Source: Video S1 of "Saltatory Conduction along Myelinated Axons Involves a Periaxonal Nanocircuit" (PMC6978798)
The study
The authors combine patch-clamp recording, calibrated voltage-sensitive-dye imaging, electron microscopy and cable modelling of layer 5 pyramidal neurons in acute brain slices of rat somatosensory cortex, to ask which electrical circuit describes a myelinated axon.

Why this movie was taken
It records membrane potential along roughly the first 250 µm of one axon, covering nodes of Ranvier and myelinated internodes, during an action potential evoked by current injection at the soma. The cell was filled with the dye JPW3028, which reports voltage across the axon's own membrane, including beneath myelin. Top: the potential as colour (blue about -80 mV to red 40 mV) laid over a grey confocal z-stack of the same cell. Bottom: the same potential as a red line, in mV, against distance from the soma in µm. Fluorescence was acquired at 10 kHz and splined to 50 kHz for display; the movie covers 3 ms, slowed 3500 times. Nodes are not labelled in the frames shown.

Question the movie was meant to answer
How does membrane potential vary along the axon, in space and time, during an action potential?

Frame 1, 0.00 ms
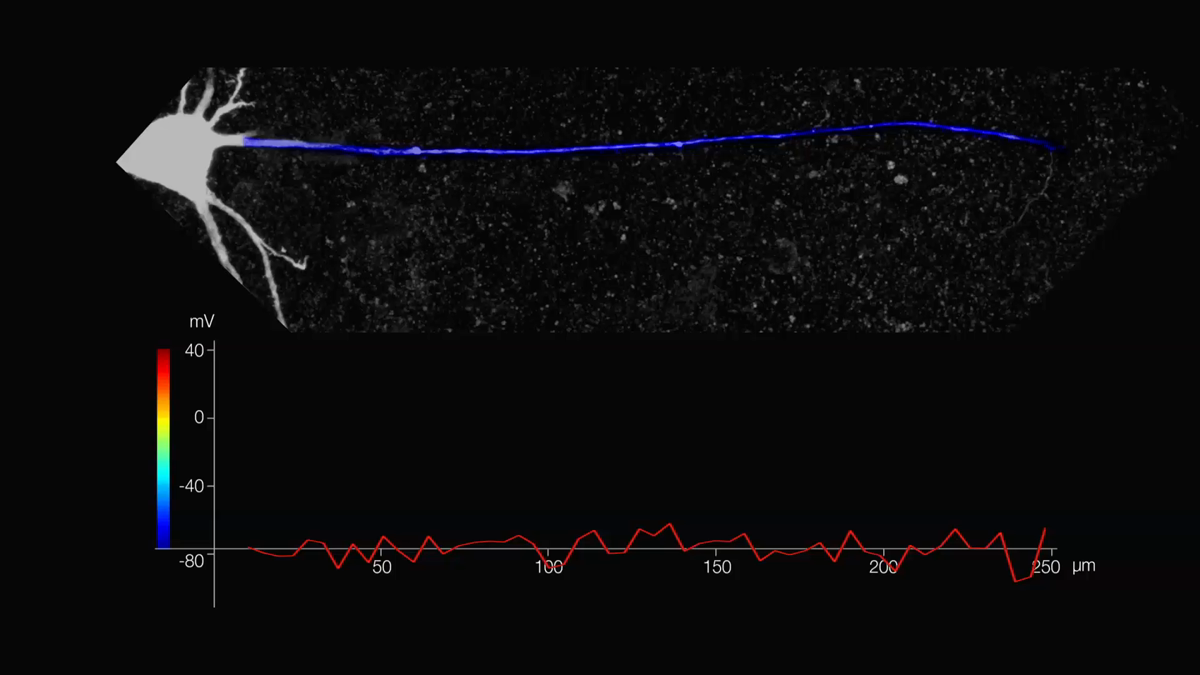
The axon is at rest, poised to fire. This layer 5 pyramidal neuron collects input on its dendrites and soma and sends output along one axon. In such cells, spikes usually start in the axon initial segment, in about the first 50 µm, where dense Na⁺ channels give a low threshold. Beyond it, oligodendrocyte myelin wraps the internodes, reducing the charge needed to depolarise them, while Na⁺ channels clustered at the nodes renew the inward current. That current spreads axially and depolarises the next node.

What the internodal axolemma itself experiences is less certain. If the thin periaxonal space beneath the myelin conducts, it forms a second current path, and the voltage across the axolemma can differ from that across axolemma plus myelin. JPW3028 reports the axolemmal voltage, so it can show how nodes and internodes charge during a spike.

For now, potential stays near −75 mV from soma to about 250 µm, with no depolarised region or travelling front. The jagged excursions of 10 mV or more between neighbouring points are probably optical noise, since axial current would smooth such steep differences at rest. The swellings along the axon cannot be assigned as nodes from this frame.

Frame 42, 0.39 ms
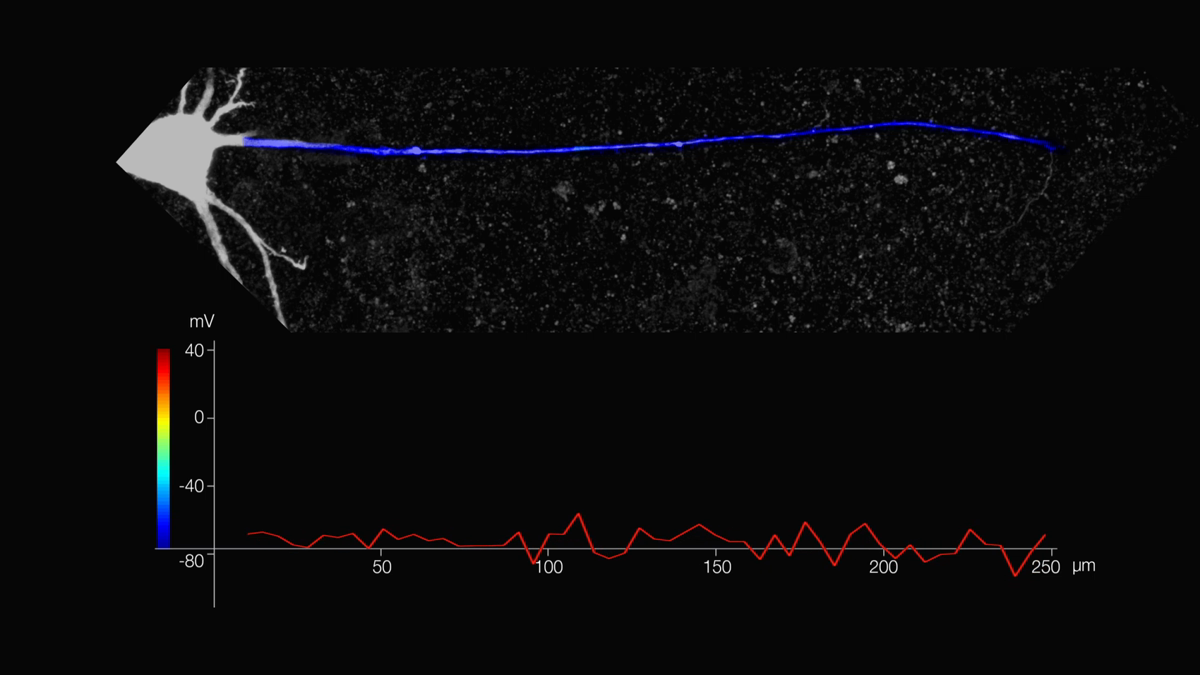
The axon has not yet fired. No stretch shows a regenerative upstroke, and from the proximal axon to about 250 µm the axolemma stays within roughly 10–20 mV of rest. The initial segment is probably still charging toward threshold: current injected at the soma flows along the axon core and slowly loads the membrane while most Na⁺ channels remain closed.

The first 70 µm or so may hint at this, since from about 0.2 ms most points there sit a few millivolts above the baseline, near −70 mV. That shift is no larger than the noise, and splined frames are not independent samples, so it is only suggestive.

Farther out, isolated peaks, such as one near −55 mV at about 110 µm, come and go without spreading to neighbouring membrane or moving along the axon. This supports the earlier reading of optical noise, rather than nodes firing on their own.

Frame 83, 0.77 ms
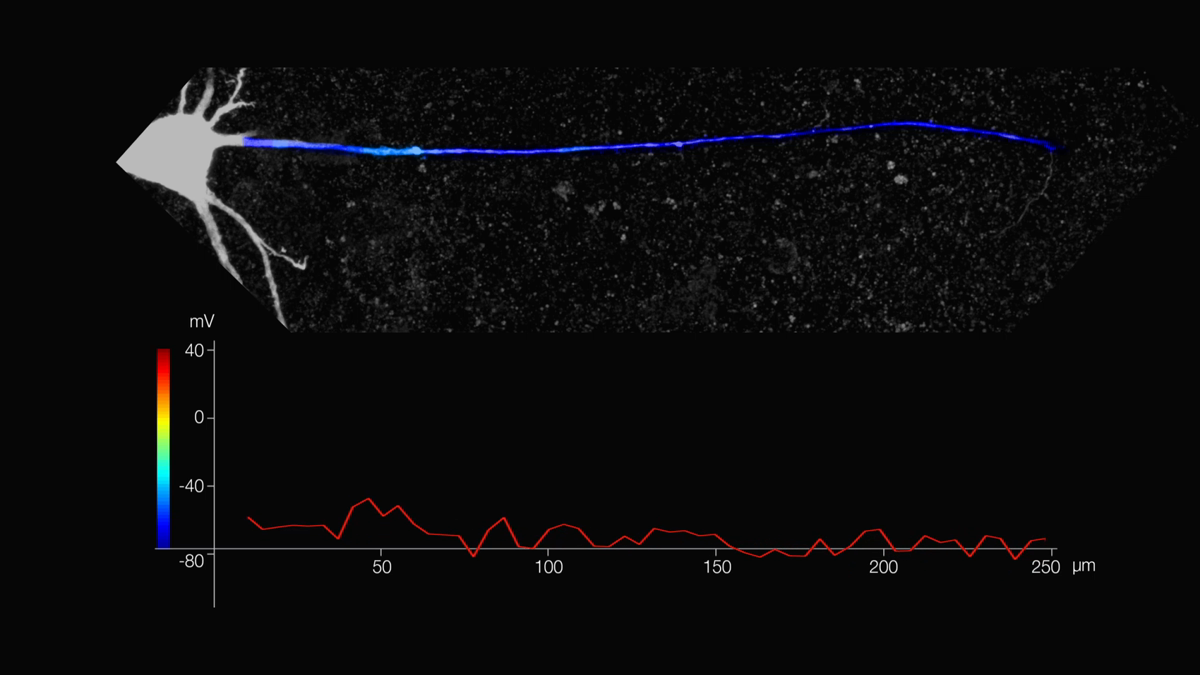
The distal part of the axon initial segment is probably starting to generate the spike. Between about 40 and 60 µm from the soma, the axolemma has climbed from near −70 mV to about −50 mV. This rise counts as an event because neighbouring points share it, and it has persisted and grown since about 0.6 ms.

The membrane nearer the soma is also depolarised, but only to about −65 to −57 mV. Current spreading passively from the soma should decay with distance, so a peak farther out points to a local inward current, most likely low-threshold Na⁺ channels opening at this site. The earlier hint of proximal charging now looks more credible.

The potential is still far below 0 mV, so this looks like the foot of the spike rather than its full upstroke. Beyond about 150 µm the axon stays near −75 mV. Some current may be reaching the 100–150 µm stretch, but the few millivolts there do not clearly exceed the noise.

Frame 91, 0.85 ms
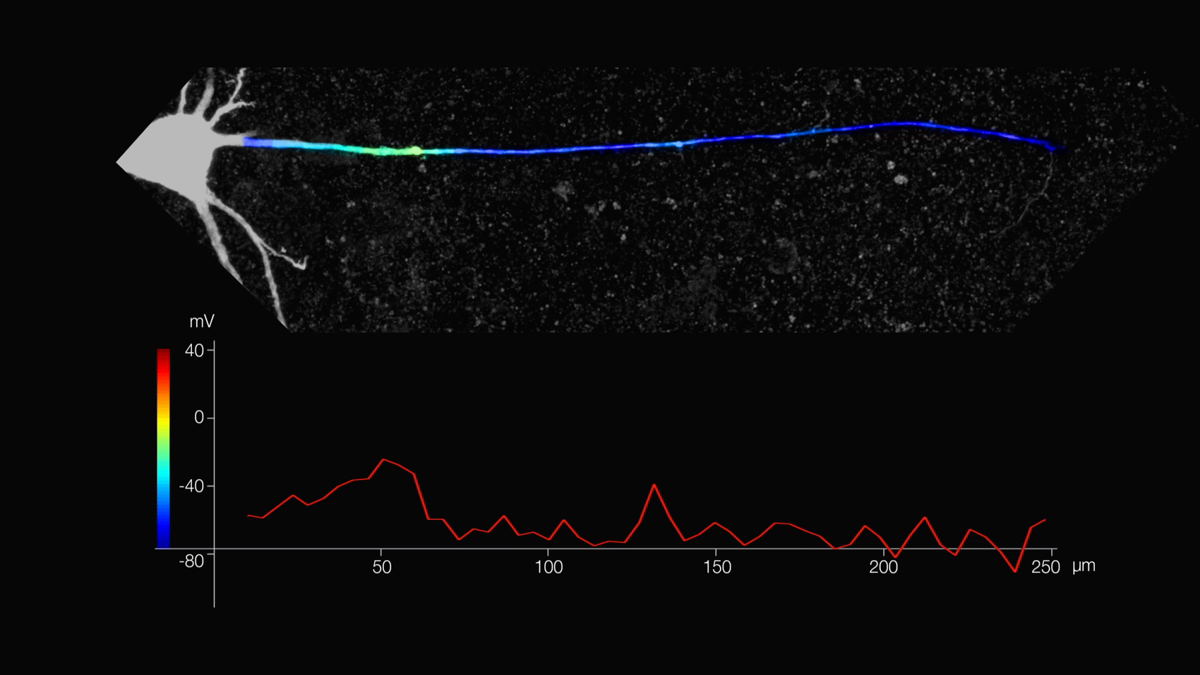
The axon initial segment has now entered the spike's upstroke, which supports the earlier reading of a local start there. Near 50 µm the axolemma rises from about −50 to −25 mV in under 0.1 ms, and it accelerates, as expected when Na⁺ entry opens more Na⁺ channels. Depolarisation also spreads back toward the soma: most membrane at 24–42 µm gains roughly 12–18 mV, while at 10 µm it stays near −57 mV, probably held back by the soma's large capacitance.

Beyond 60 µm the potential falls steeply, to about −60 mV within 5 µm. Myelin may begin here, with a conducting periaxonal space reducing the voltage the axolemma sees, but noise could exaggerate the step.

At about 130 µm, a local peak has grown to −40 mV while membrane at 110–120 µm stays near −70 to −75 mV. It may be a node responding ahead of the intervening internode. Because this interval spans only about one acquired sample, noise remains possible.

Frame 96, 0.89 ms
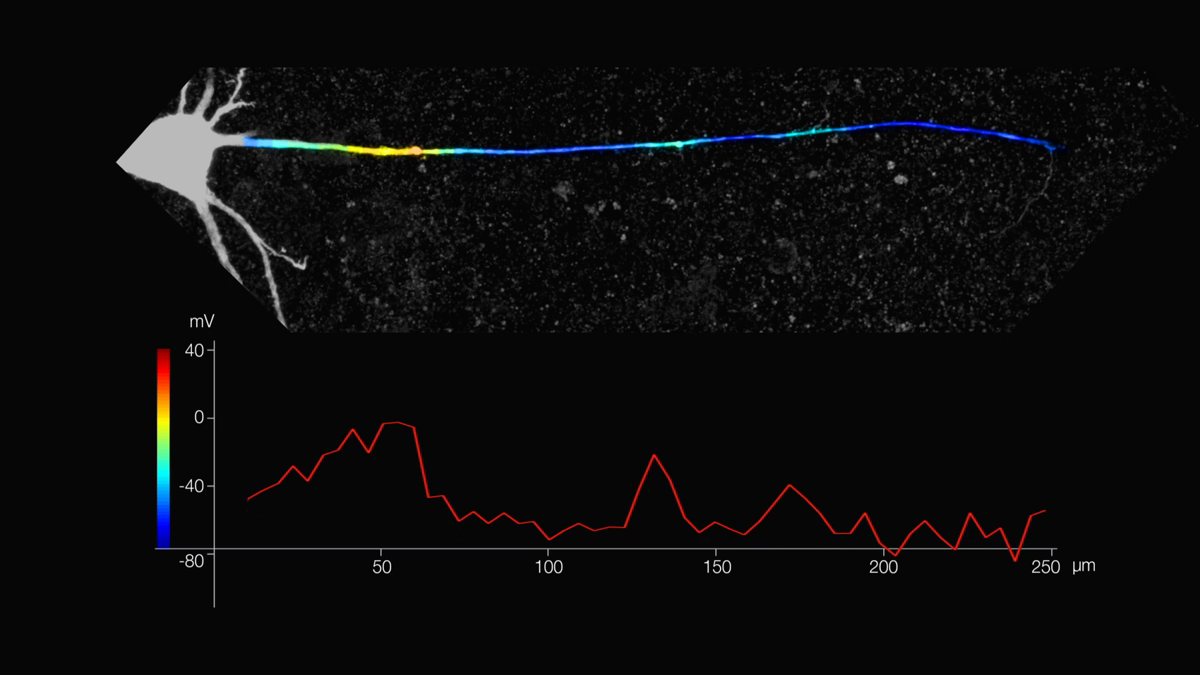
The initial segment is now well into its upstroke: the axolemma at 50–60 µm climbs from about −25 to −3 mV, probably as Na⁺ entry reinforces itself. Depolarisation keeps invading backward, though membrane at 10 µm reaches only about −48 mV.

Ahead, the axon is charging at separate sites. The peak at 130 µm keeps growing, to about −22 mV across neighbouring points, so a node is now likelier than noise. A second probable node near 170 µm has risen from about −62 to −40 mV, close to where a thin side branch seems to leave.

Between the spike and the first node, the axolemma beyond 70 µm gains only about 6 mV on average, staying at −55 to −71 mV. Yet current reaching that node must pass through this core. Most likely the periaxonal space depolarises with the core, leaving little voltage change across the axolemma; the steeper drop past 60 µm fits this. The interval is shorter than one acquired sample, so exact rates are interpolated.

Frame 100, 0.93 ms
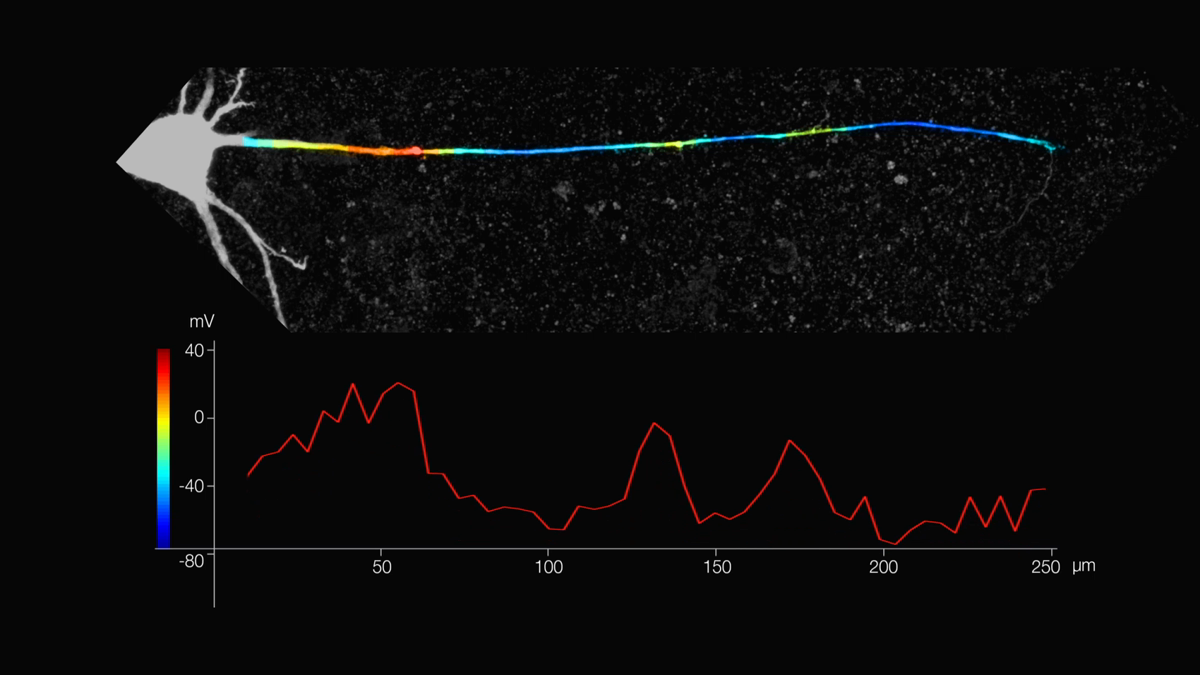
The spike now overshoots in the distal initial segment while both probable nodes regenerate ahead of it. At 55 µm the axolemma goes from about −3 to +20 mV, so net current there is still inward, probably carried by Na⁺. The backward spread continues, with 10 µm reaching about −34 mV.

The 130 µm site climbs from −22 to −3 mV and the 170 µm site from −39 to −13 mV. Their nearly simultaneous rise suggests a lag of only some tens of microseconds, too short for this sampling to measure well.

Internodal axolemma does depolarise, but by only about 5–12 mV: much of 80–120 µm sits near −55 mV, and membrane between the nodes near −57 mV. That strengthens the case for a periaxonal space that shares the core's voltage change. The peaks are 15–20 µm wide, whereas nodes are typically 1–2 µm long, so adjoining paranodal membrane may charge too, or light scatter may broaden them.

The distal end also rises, to about −42 mV, possibly approaching another node or branch point.

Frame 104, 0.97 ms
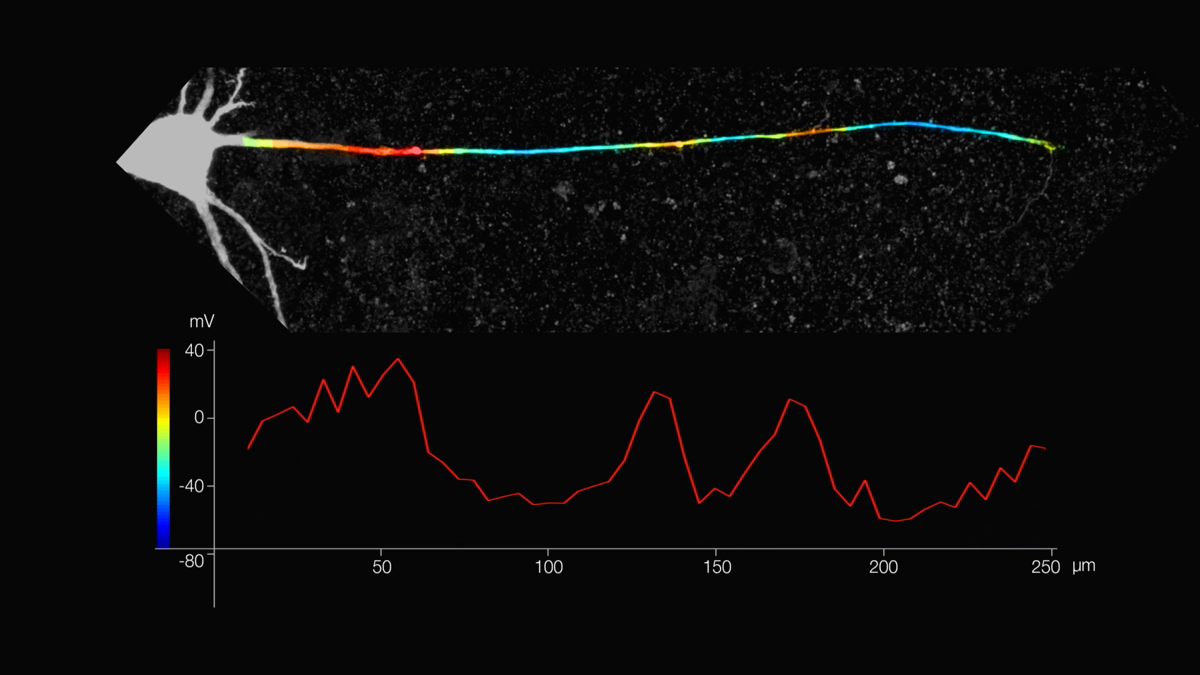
Both probable nodes now overshoot 0 mV, so the spike is regenerating at separate sites along the axon. The 130 µm site rises from about −3 to +15 mV. The 170 µm site gains more, from −13 to +11 mV, and nearly catches up. The distal initial segment reaches about +35 mV but gains less, probably as Na⁺ driving force falls and Na⁺ channels inactivate or K⁺ channels open.

The axon's far end climbs from about −42 to −17 mV, with potential graded up toward where a thin branch leaves. A third node there is now likelier, since axon branches usually arise at nodes.

Internodal axolemma is charging too, by roughly 7–15 mV, to −45 to −60 mV. Membrane near 205 µm rises although it lies some 30 µm from a node, so scattered nodal light is an unlikely sole cause. The periaxonal space therefore probably shares much, not all, of the core's voltage change. Whether internodes stay small or merely lag is still open.

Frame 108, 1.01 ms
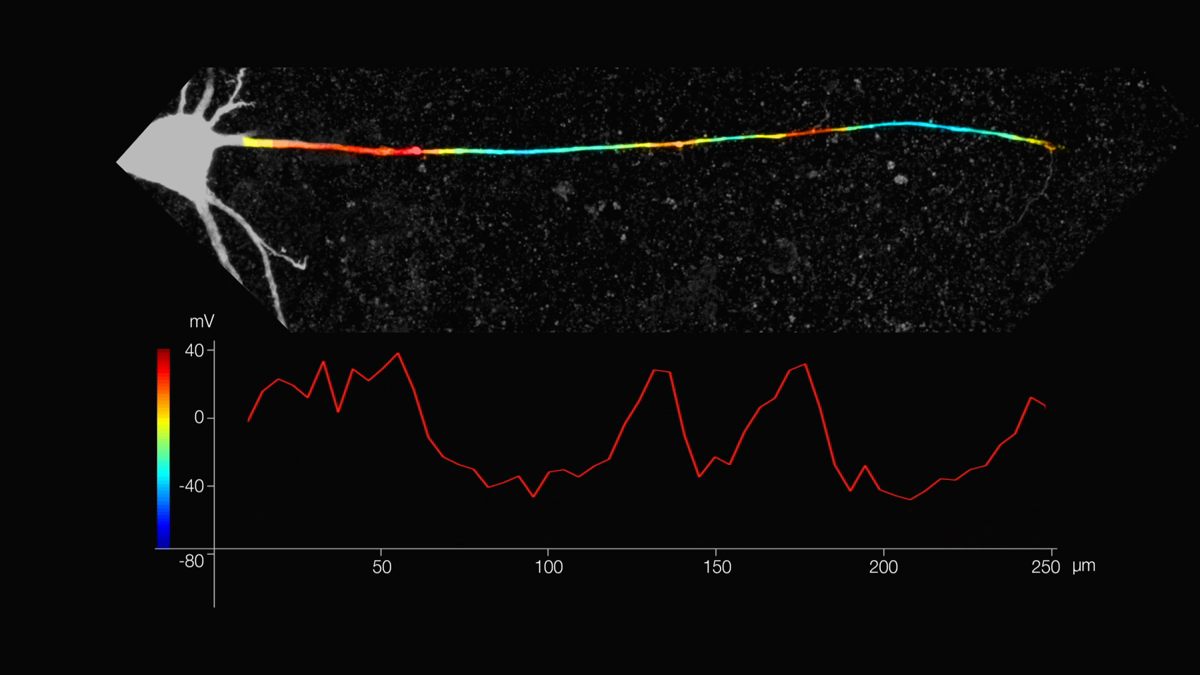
The distal initial segment is near its peak while the spike regenerates farther out. Its axolemma gains only about 3 mV, to +38 mV, as inward and outward currents approach balance. The 130 µm node reaches about +28 mV and the 175 µm node about +32 mV. The probable third node near the branch crosses 0 mV to about +12 mV. Zero-crossings near 130 and 245 µm fall some 60 µs apart, suggesting roughly 2 m/s, though the sampling makes this approximate. The spike also continues back toward the soma, with 10 µm rising to about −2 mV.

The internodal axolemma is still charging, mostly by 8–20 mV, to about −30 to −47 mV. Around 100–105 µm it gains more than the 130 µm node does, so the internode at least partly lags the nodes. That fits slow charging across a resistive periaxonal space; its final amplitude remains open.

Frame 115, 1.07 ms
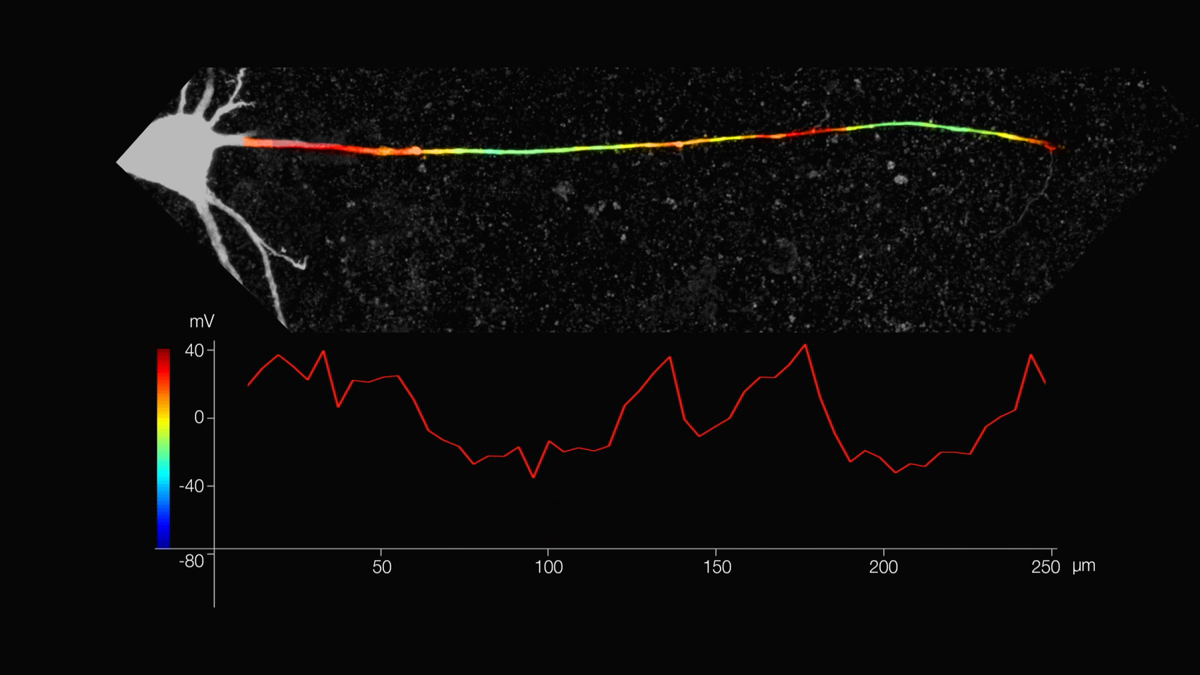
The distal initial segment has begun to repolarise while the axon beyond it is still charging. At 55 µm the axolemma falls at an accelerating pace from about +38 to +25 mV, so net current there is now outward, probably through Na⁺ channel inactivation and K⁺ channel opening. Nearer the soma the spike is still arriving, with 10 µm rising from about −2 to +20 mV.

The first two nodes slow near their peaks, at about +36 and +43 mV, while the third climbs from +12 to +38 mV.

Internodal axolemma keeps rising, mostly by 10–24 mV, even as the nodes flatten. This strengthens the case that internodes lag, consistent with charging through a resistive periaxonal space, and shows that their response is not simply small. The short stretch between the first two nodes reaches about −11 mV at its lowest, whereas the longer internodes still dip to roughly −30 to −35 mV, perhaps because nearby nodes feed it from both ends. The interval remains shorter than one acquired sample.

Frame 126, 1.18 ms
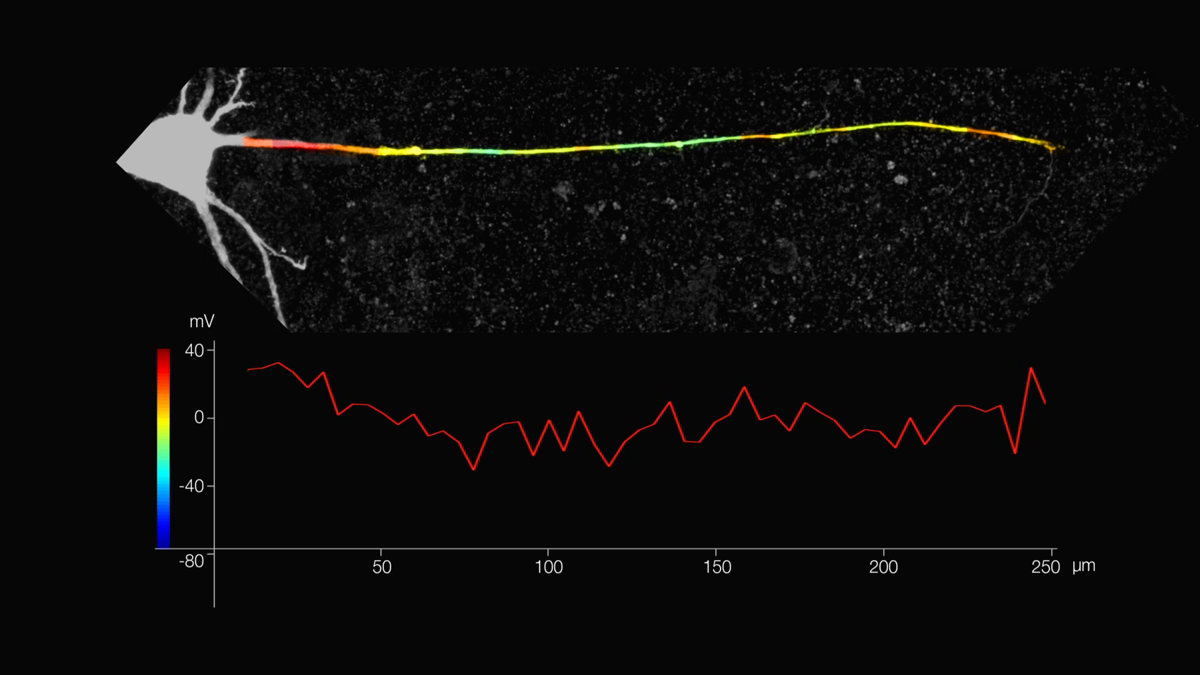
The nodes are now repolarising while much of the internodal axolemma is still depolarising, so the sharp differences along the axon largely even out. The first two nodes drop from about +36 and +43 mV to about +9 mV each. The third peaks later, near +40 mV, and has fallen only to about +30 mV, so repolarisation follows the order of firing. Na⁺ channel inactivation and K⁺ current probably drive it, with axial current into the internodes adding to the loss.

Meanwhile, internodal membrane near 85–90 µm rises from about −22 to −3 mV and begins to level off, while the stretch near 225 µm climbs from −21 to +7 mV. This opposite movement strongly supports an internodal lag and cannot be scattered nodal light. The response is not uniform: membrane near 145 µm has already turned back down to −14 mV. Where internodes level off, they stay below the nodal peaks, so they look both delayed and smaller, consistent with a resistive periaxonal space.

The initial segment falls to about 0 mV, while membrane at 10 µm is just past its peak near +30 mV, probably slowed by the soma's capacitance.

